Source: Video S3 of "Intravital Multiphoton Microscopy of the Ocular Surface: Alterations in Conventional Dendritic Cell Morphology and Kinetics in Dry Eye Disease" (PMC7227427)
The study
The authors image the eye surface of living, anaesthetised mice to measure the 3D shape and movement of conventional dendritic cells, and their relation to sensory nerves, in untreated mice and in mice given experimental dry eye disease by four weeks in dry, moving air.

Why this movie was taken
It is the untreated (naïve) example for the central cornea, from a 6- to 8-week-old female CD11c-YFP × Thy1-YFP mouse. YFP (labelled yellow, but looking whitish over the blue in the frame supplied) marks both CD11c+ dendritic cells and Thy1+ nerves, so colour alone does not separate them; the authors used shape among their criteria. Blue is second harmonic generation from collagen. Single panel after a title card. Scans were taken every 30–60 s for up to an hour; the clock on the last frame reads 0:30:12. A coloured bar marked Time is shown; in the paper's figure, coloured lines are cell tracks coded by time. Scale bar 50 µm.

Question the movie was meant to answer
What do dendritic cells in the central cornea of an untreated mouse look like, and how, if at all, do they move over the recording?

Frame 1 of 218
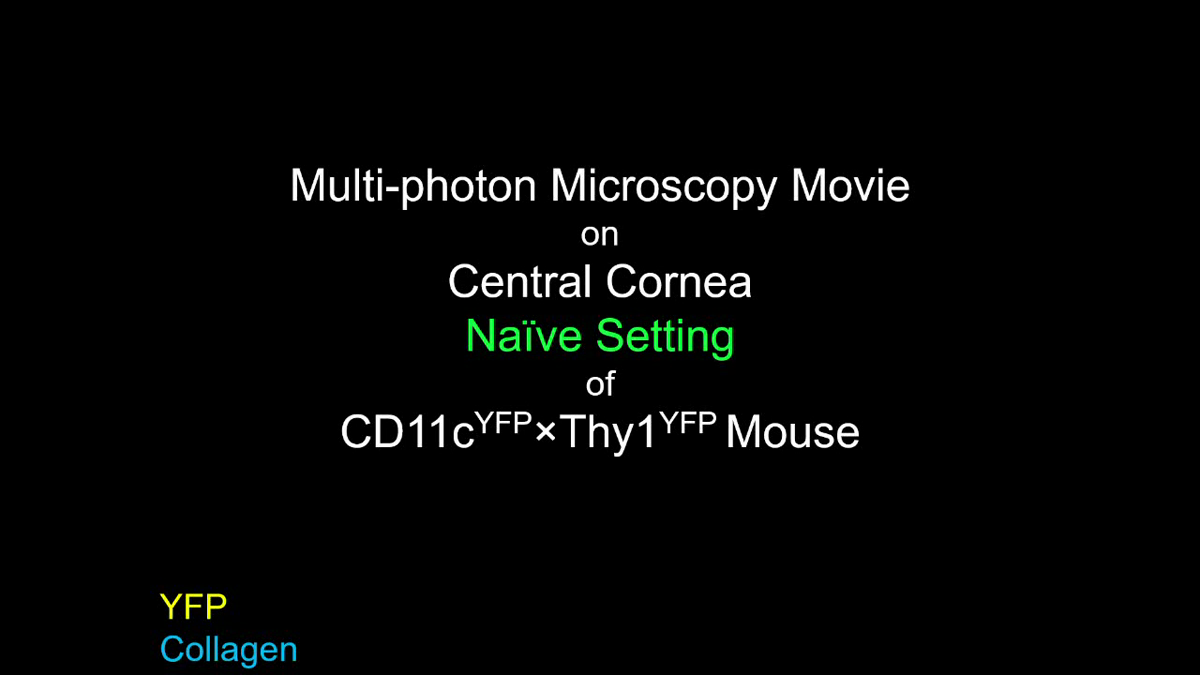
The central cornea is a transparent, avascular tissue: a stratified epithelium lies over a stroma of ordered collagen lamellae, and sensory axons from the trigeminal ganglion pass through the stroma and branch into a dense plexus at the base of the epithelium. Conventional dendritic cells share this space. In other work on resting corneas, they are sparse in the centre compared with the periphery and sit mostly in or just beneath the basal epithelium, where they sample antigen and, once activated, can carry it to draining lymph nodes. Resident dendritic cells of barrier epithelia usually stay in place and probe with their processes, whereas inflammation can change their shape, number and speed.

Here YFP reports both CD11c-expressing dendritic cells and Thy1-expressing axons, so compact, branched bodies will have to be told from long, continuous fibres by shape. Second harmonic signal from fibrillar collagen needs no label and marks the stroma, giving a depth and position reference. The recording probes baseline shape and motility in an unchallenged eye, against which dry eye can be judged.

This opening frame is a title card confirming the naïve central cornea; it shows no tissue, so the cells' present state cannot yet be read.

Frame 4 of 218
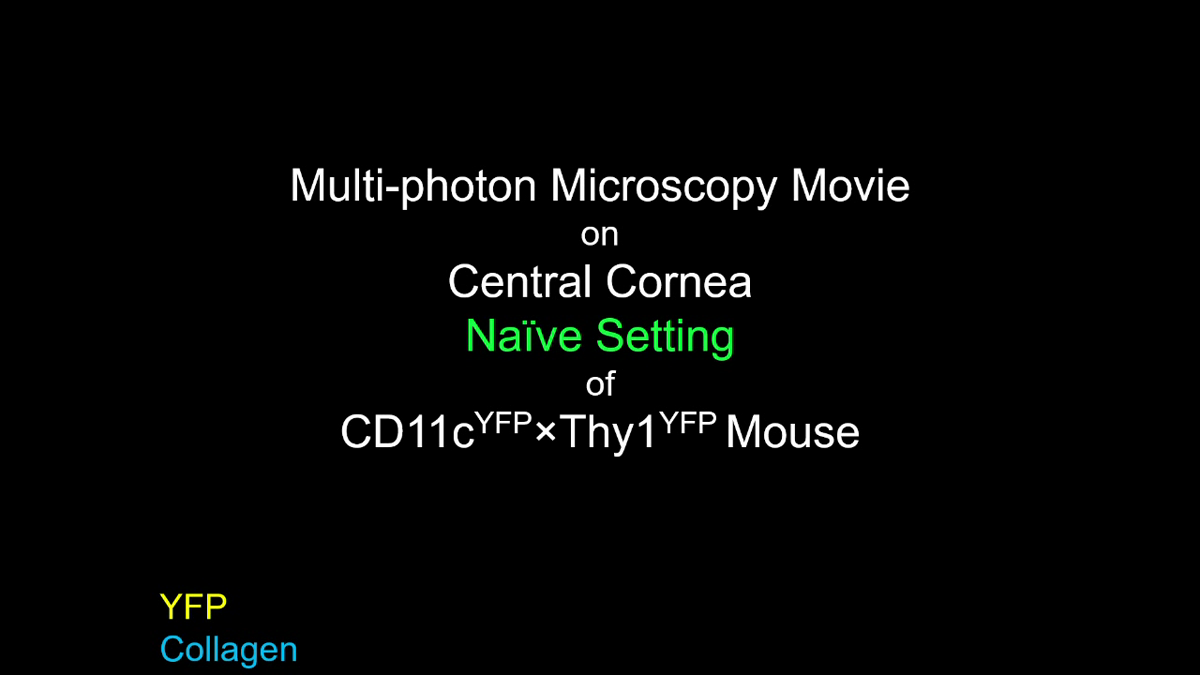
The cornea itself is still out of view: the title card is unchanged, so no dendritic cell, axon or collagen has been imaged yet, and this interval says nothing about whether the cells are still or moving. No biological time can be read from it either.

The useful step now is to set out what the tissue could show. If the resident dendritic cells of this unchallenged cornea are acting as sessile sentinels, their bodies should hold position against the collagen and the nerve fibres over the half hour, with any activity confined to their processes. If they are patrolling, individual bodies should change place relative to those same landmarks. Axon trunks should not relocate on this timescale, so a shift shared by nerves, collagen and cells together would point to movement of the eye or the animal's breathing, not to cell migration.

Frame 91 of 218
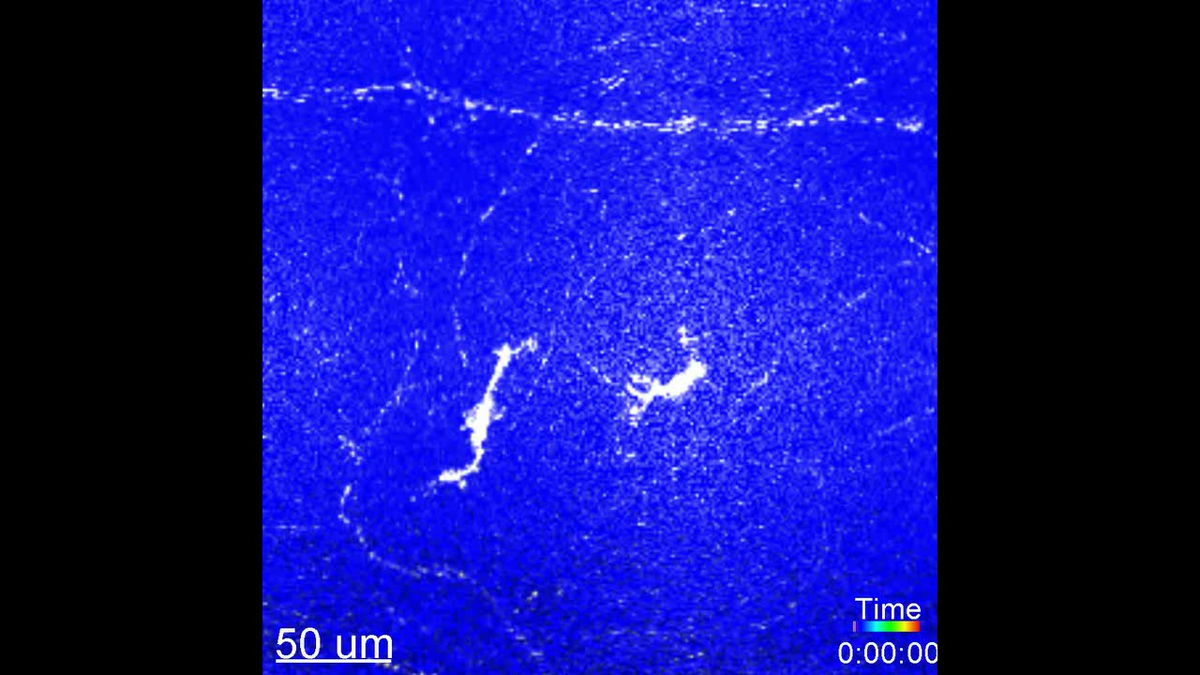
The central cornea now comes into view at clock zero, with two dendritic cells in a field about 290 µm wide, in keeping with the sparse resident population described in other work. Shape identifies them: both are intensely YFP-positive, with a thick body and short, blunt processes. One is drawn out to about 70 µm end to end and bent at both ends, while the other is more compact, about 40 µm, with a forked end and side processes. The extended form probably lets a lone cell sample more tissue, but a still cannot separate probing from crawling.

The Thy1-positive axons are much dimmer and run as thin, beaded lines: one trunk crosses the field and finer branches curve between the cells. The beads may be varicosities, though noise also breaks up the lines. One branch passes close to the elongated cell, but contact cannot be established without depth. Collagen signal fills the field almost evenly, so the axons are the better landmarks for judging movement.

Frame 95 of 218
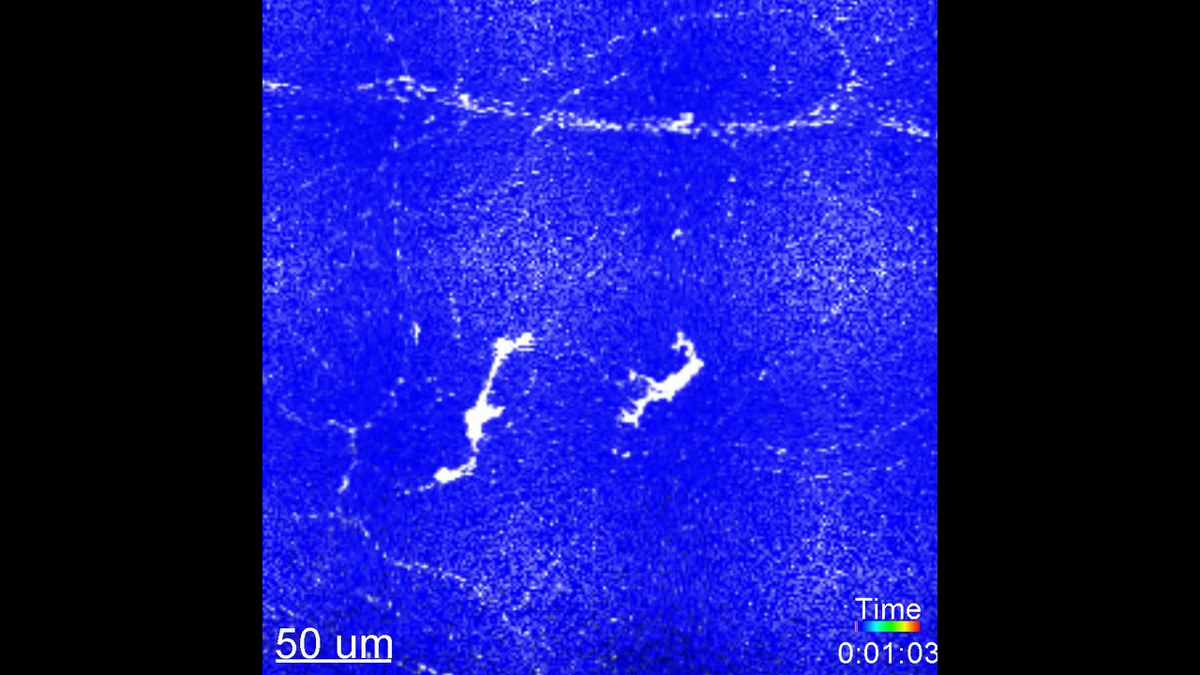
Over this first minute, both dendritic cells stay in place: their thick bodies keep their positions relative to the main axon trunk, so neither shows clear crawling, as expected of resident sentinels.

Their processes may be more active. The compact cell's upper process, at first a detached spot, now joins the body as a hook, and its forked end has become one main arm with a smaller spur. The elongated cell keeps its bent shape but shows a thicker side process at mid-body and a clearer thin extension from its lower tip. Actin-driven extension and retraction could do this within a minute, and would let an anchored cell probe its surroundings.

However, this is a single 63-second step, and fine axon branches have also appeared and vanished too fast for growth or loss. The imaged depth or signal has probably shifted slightly, so some apparent process change may simply be parts of the cell coming into view. Repeated change around a steady body would favour real probing.

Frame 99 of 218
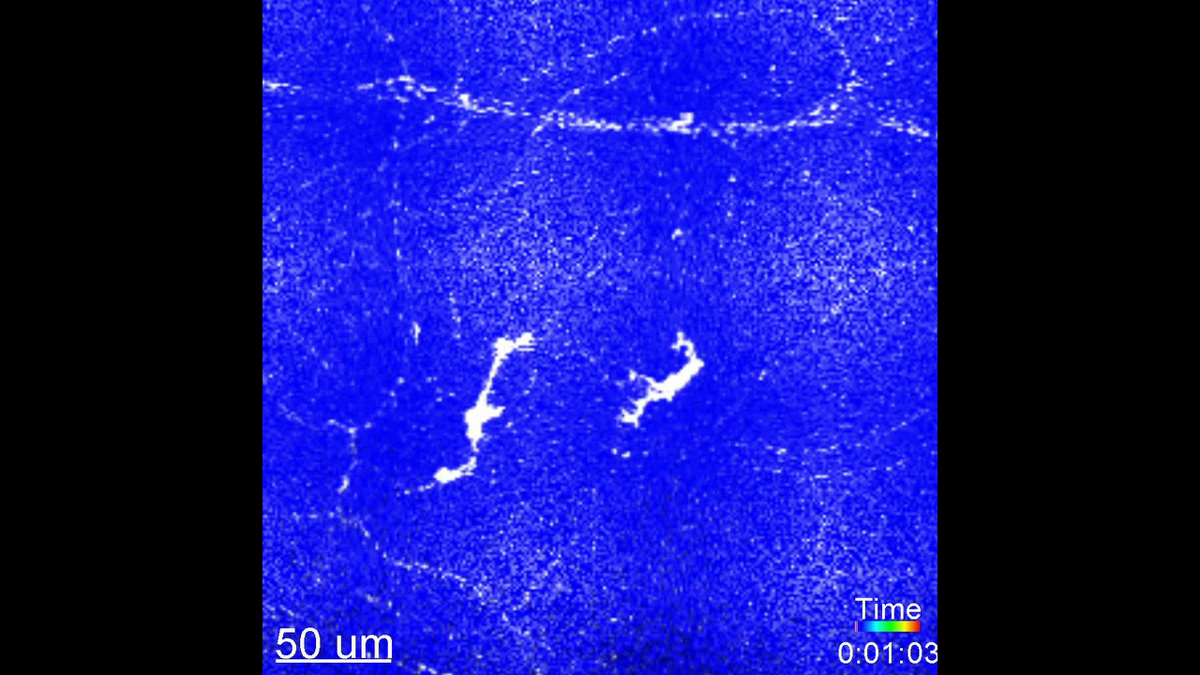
The cornea has not moved on in biological time: the clock still reads 0:01:03, and both dendritic cells, the axons and even the fine speckle in the collagen signal are identical, so this is the same scan held on screen. The unchanged cell shapes are therefore not evidence that the dendritic cells are resting, and the process changes seen over the first minute have been neither repeated nor reversed.

The held scan does allow one caution about the elongated cell. Its upper end breaks into short, parallel teeth, which probably come from slight tissue movement during line scanning, perhaps from breathing or pulse, so they should not be counted as fine protrusions. The larger features, such as the mid-body side process and the compact cell's hooked arm, are more credible as cell structure, but whether the cell is actively remodelling them needs the next time point.

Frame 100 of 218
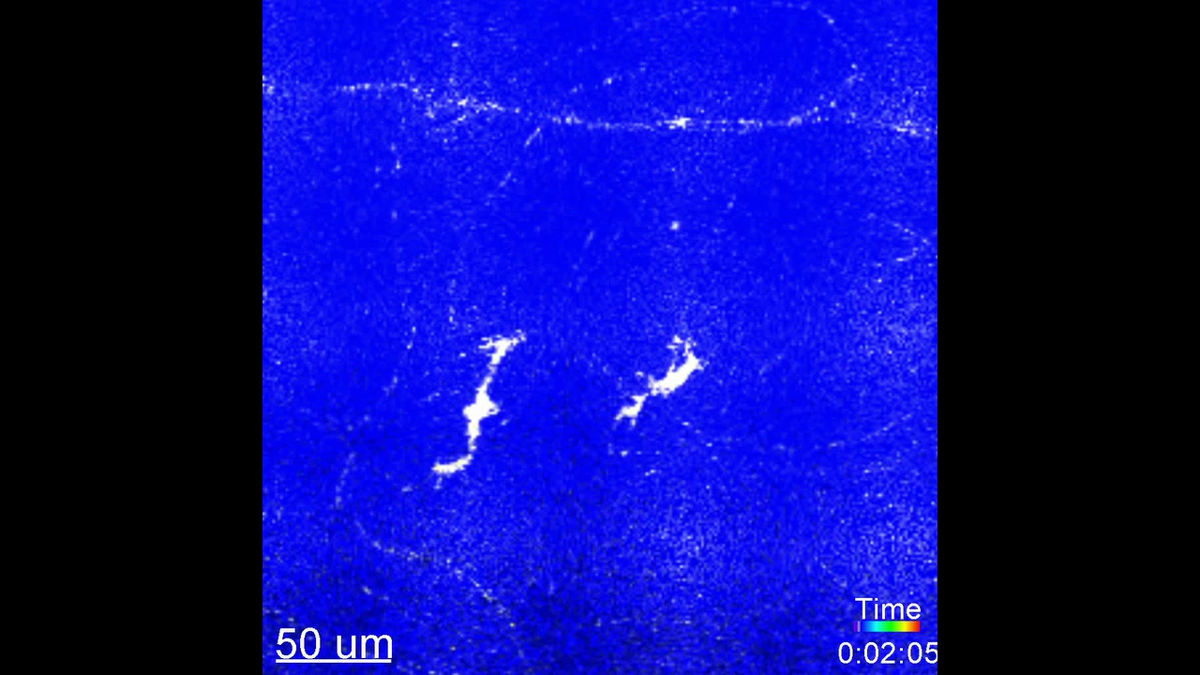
Both dendritic cells remain anchored through the second minute. Their bodies sit a few micrometres nearer the main axon trunk, but the fine axon below the elongated cell and a small bright spot between trunk and cells shift similarly, so the tissue has probably moved or been slightly distorted during scanning; neither cell has crawled.

The ends of the cells change again around these steady bodies. The elongated cell's upper end, previously bent to one side, now spreads to both sides, its mid-body side process is blunter, and the thin extension from its lower tip is reduced to an isolated spot, with a short spur nearer the tip. The compact cell has lost most of its side process, and its hook looks ragged.

This second round of change modestly favours probing by a sessile cell. However, much of it is loss of thin, dim parts while axons and collagen signal also change, so a small depth shift could explain it. The new sideways spread is better evidence, though its toothed edge is still partly scan motion.

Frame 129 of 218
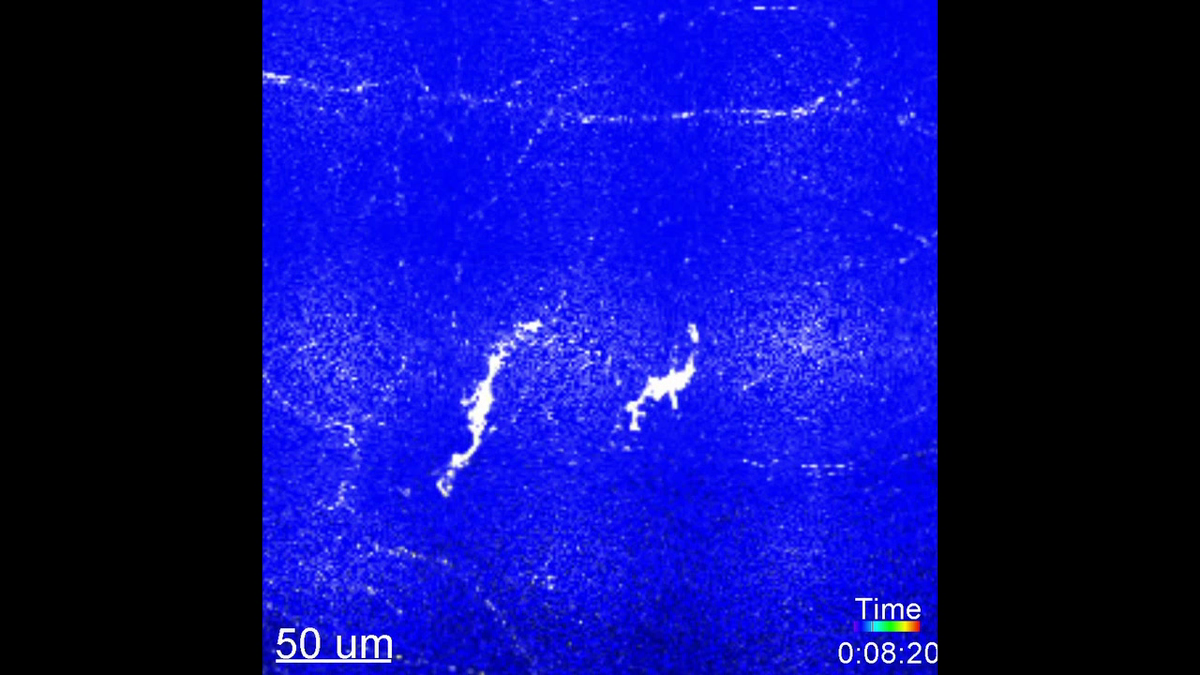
Both dendritic cells remain sessile but keep reshaping over these six minutes: their bodies stay within a few micrometres of their places between the axon trunk and the finer fibre below, and the small mismatches resemble the tissue distortion seen earlier.

The elongated cell stretches, unevenly, from about 70 to 86 µm, reaching 84 µm at 5:13, dipping to 78 µm at 7:18 and lengthening again by 8:20, mainly as its lower end turns from sideways to downward and finishes in a small fork. Because the downward turn recurs over successive scans, it favours real, probably actin-driven extension over a single depth shift. The cell's sideways spread at its upper end lasts to about seven minutes, then one arm is lost. The compact cell's ragged hook becomes a smooth, curved arm that persists, so it is real cell structure.

The compact cell's new downward spur, and the lost upper arm, rest on the latest scan alone, in which the trunk is also fainter, so they need confirmation. A faint thread spans the gap between the cells at 7:18. Fragments along the same line show in the opening two minutes and at 5:13, so it is probably a fixed axon that comes in and out of view rather than a new contact between the cells.

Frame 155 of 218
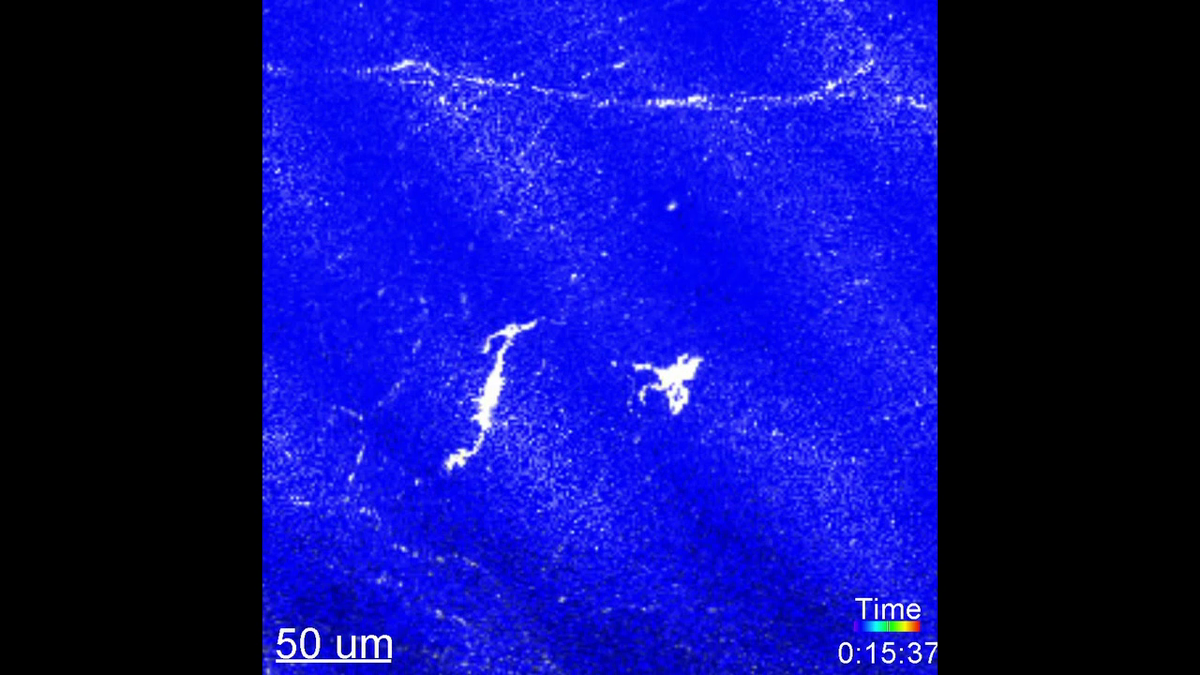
Both dendritic cells stay anchored while redistributing their processes. Their bodies hold position, within a few micrometres of tissue drift, against the axon trunk and a small bright spot below it.

The compact cell changes from two-ended to star-shaped and draws itself in, its greatest span falling from about 42 to 31 µm. Its curved upper arm shortens by roughly 13 µm to a stub between 8:20 and 11:27, while the downward spur, now confirmed, grows and forks. Its original arm on the side of the elongated cell still reaches down at 13:32 but is pulled back by 14:35; two shorter processes point that way at 15:37, the lower probably its remnant and the upper newly formed. Because one side withdraws as another extends while the trunk remains visible, a depth shift alone is an unlikely cause. Local actin assembly and disassembly probably drives it, letting a fixed cell sample new directions.

The elongated cell pulls in its lower end, shortening to about 74 µm, so its earlier stretch was reversible rather than the start of crawling. Its missing upper arm is back as a stub at 9:22 and a longer branch from 10:25 onward; retraction with regrowth cannot be separated from brief loss of focus.

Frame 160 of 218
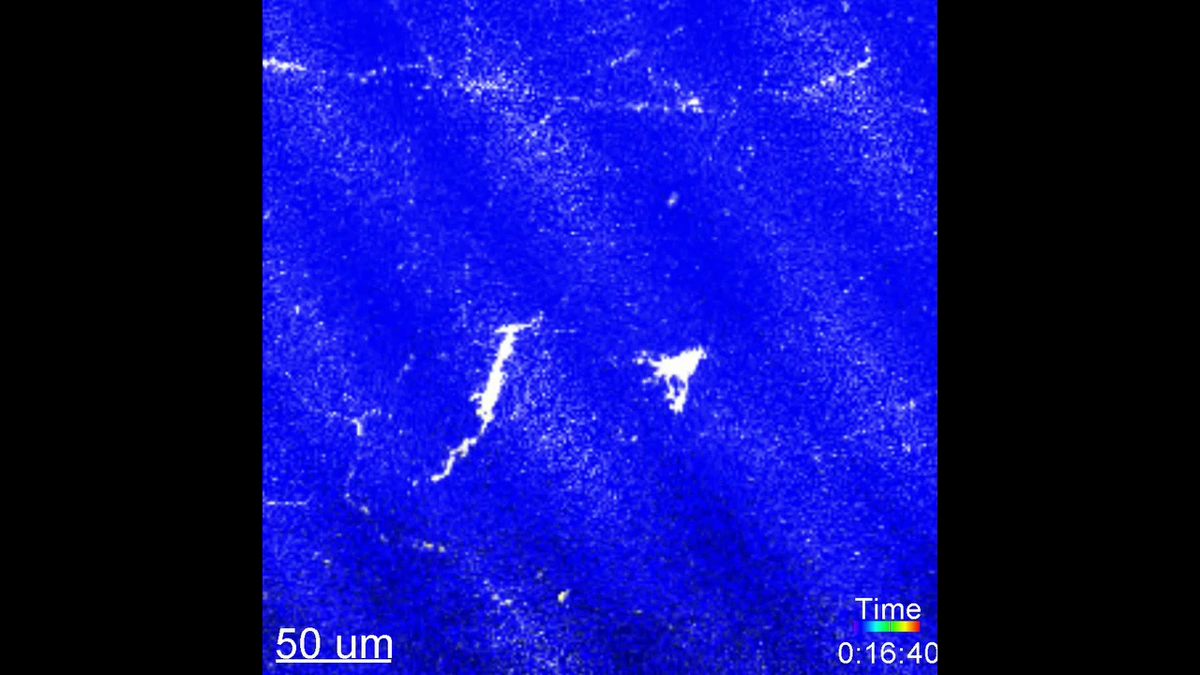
Both dendritic cells stay anchored through this 63-second step while the elongated cell appears to send its lower end out again. That end changes from a thick, folded clump to a thinner, kinked process reaching about 8 µm farther, toward a small spot that hardly moves, and the cell lengthens to roughly 85 µm. Unfolding or renewed actin-driven extension could do this, making a second stretch after the earlier retraction, as expected of repeated probing.

The elongated cell's hooked upper arm is reduced to a stub as the neck beside it thickens, perhaps because cytoplasm is redistributing. The compact cell keeps its forked downward spur but loses the lower of the two processes pointing toward its neighbour, leaving a more triangular body.

The axon trunk has also become fainter and broken while a finer axon sharpens, so the imaged depth has probably changed. The losses and the thicker neck therefore need confirmation, as does the extension's persistence.

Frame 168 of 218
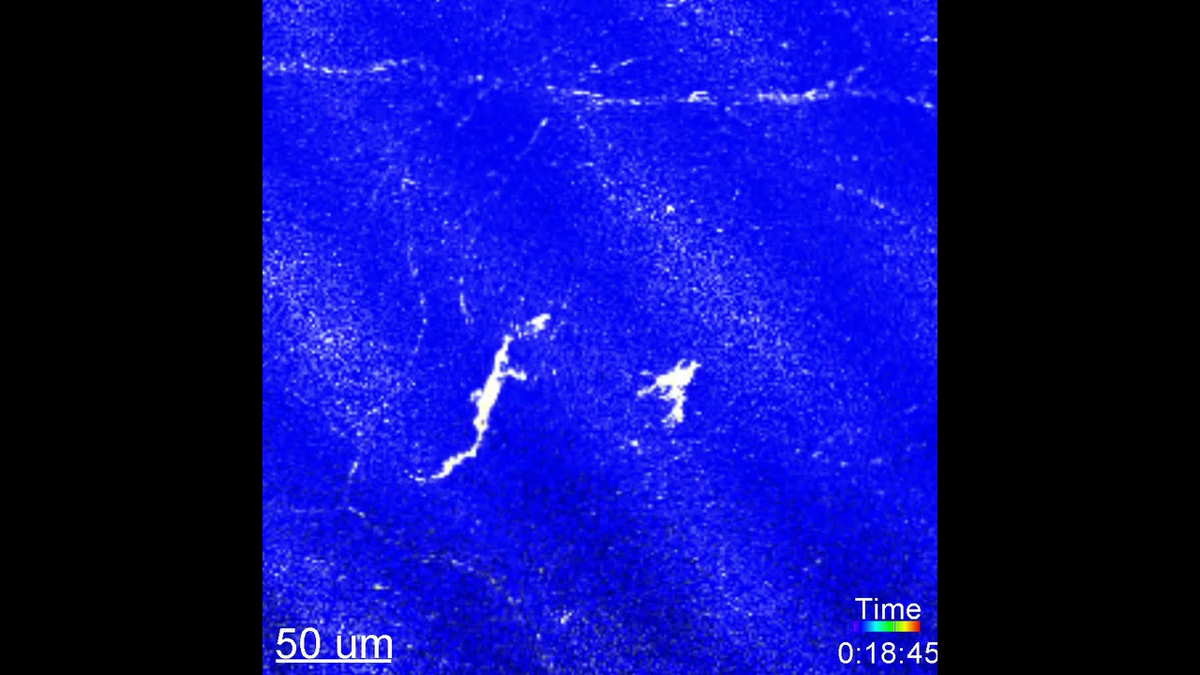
Both dendritic cells continue to probe from fixed positions. The elongated cell's body moves by only about 1 µm, while the compact cell's body sits about 6 µm farther from the trunk and the small bright spot below the trunk about 3 µm. The compact cell had been displaced toward the trunk in the previous scan and is now back near its earlier place, so local tissue distortion explains this better than crawling.

The elongated cell's lower extension persists through both new scans, supporting a real second stretch. By 18:45 a faint thread continues from its tip to the isolated spot beyond it. That spot kept its place even while the tip was drawn back, so the process has probably reached out to a fixed structure, perhaps an axon bead, rather than the spot being part of the cell. The cell also regains a stout upper arm, first as a thin bend at 17:42, and its neck narrows again. A side process about 10 µm long appears toward the compact cell in the latest scan alone, so rapid actin-driven protrusion is plausible but unconfirmed.

The compact cell's lower process toward its neighbour is faint at 17:42 and distinct again at 18:45, so its earlier loss was probably dimming or defocus. Its forked spur now looks like one frayed stalk, but the axons have also changed in clarity, so depth may contribute.

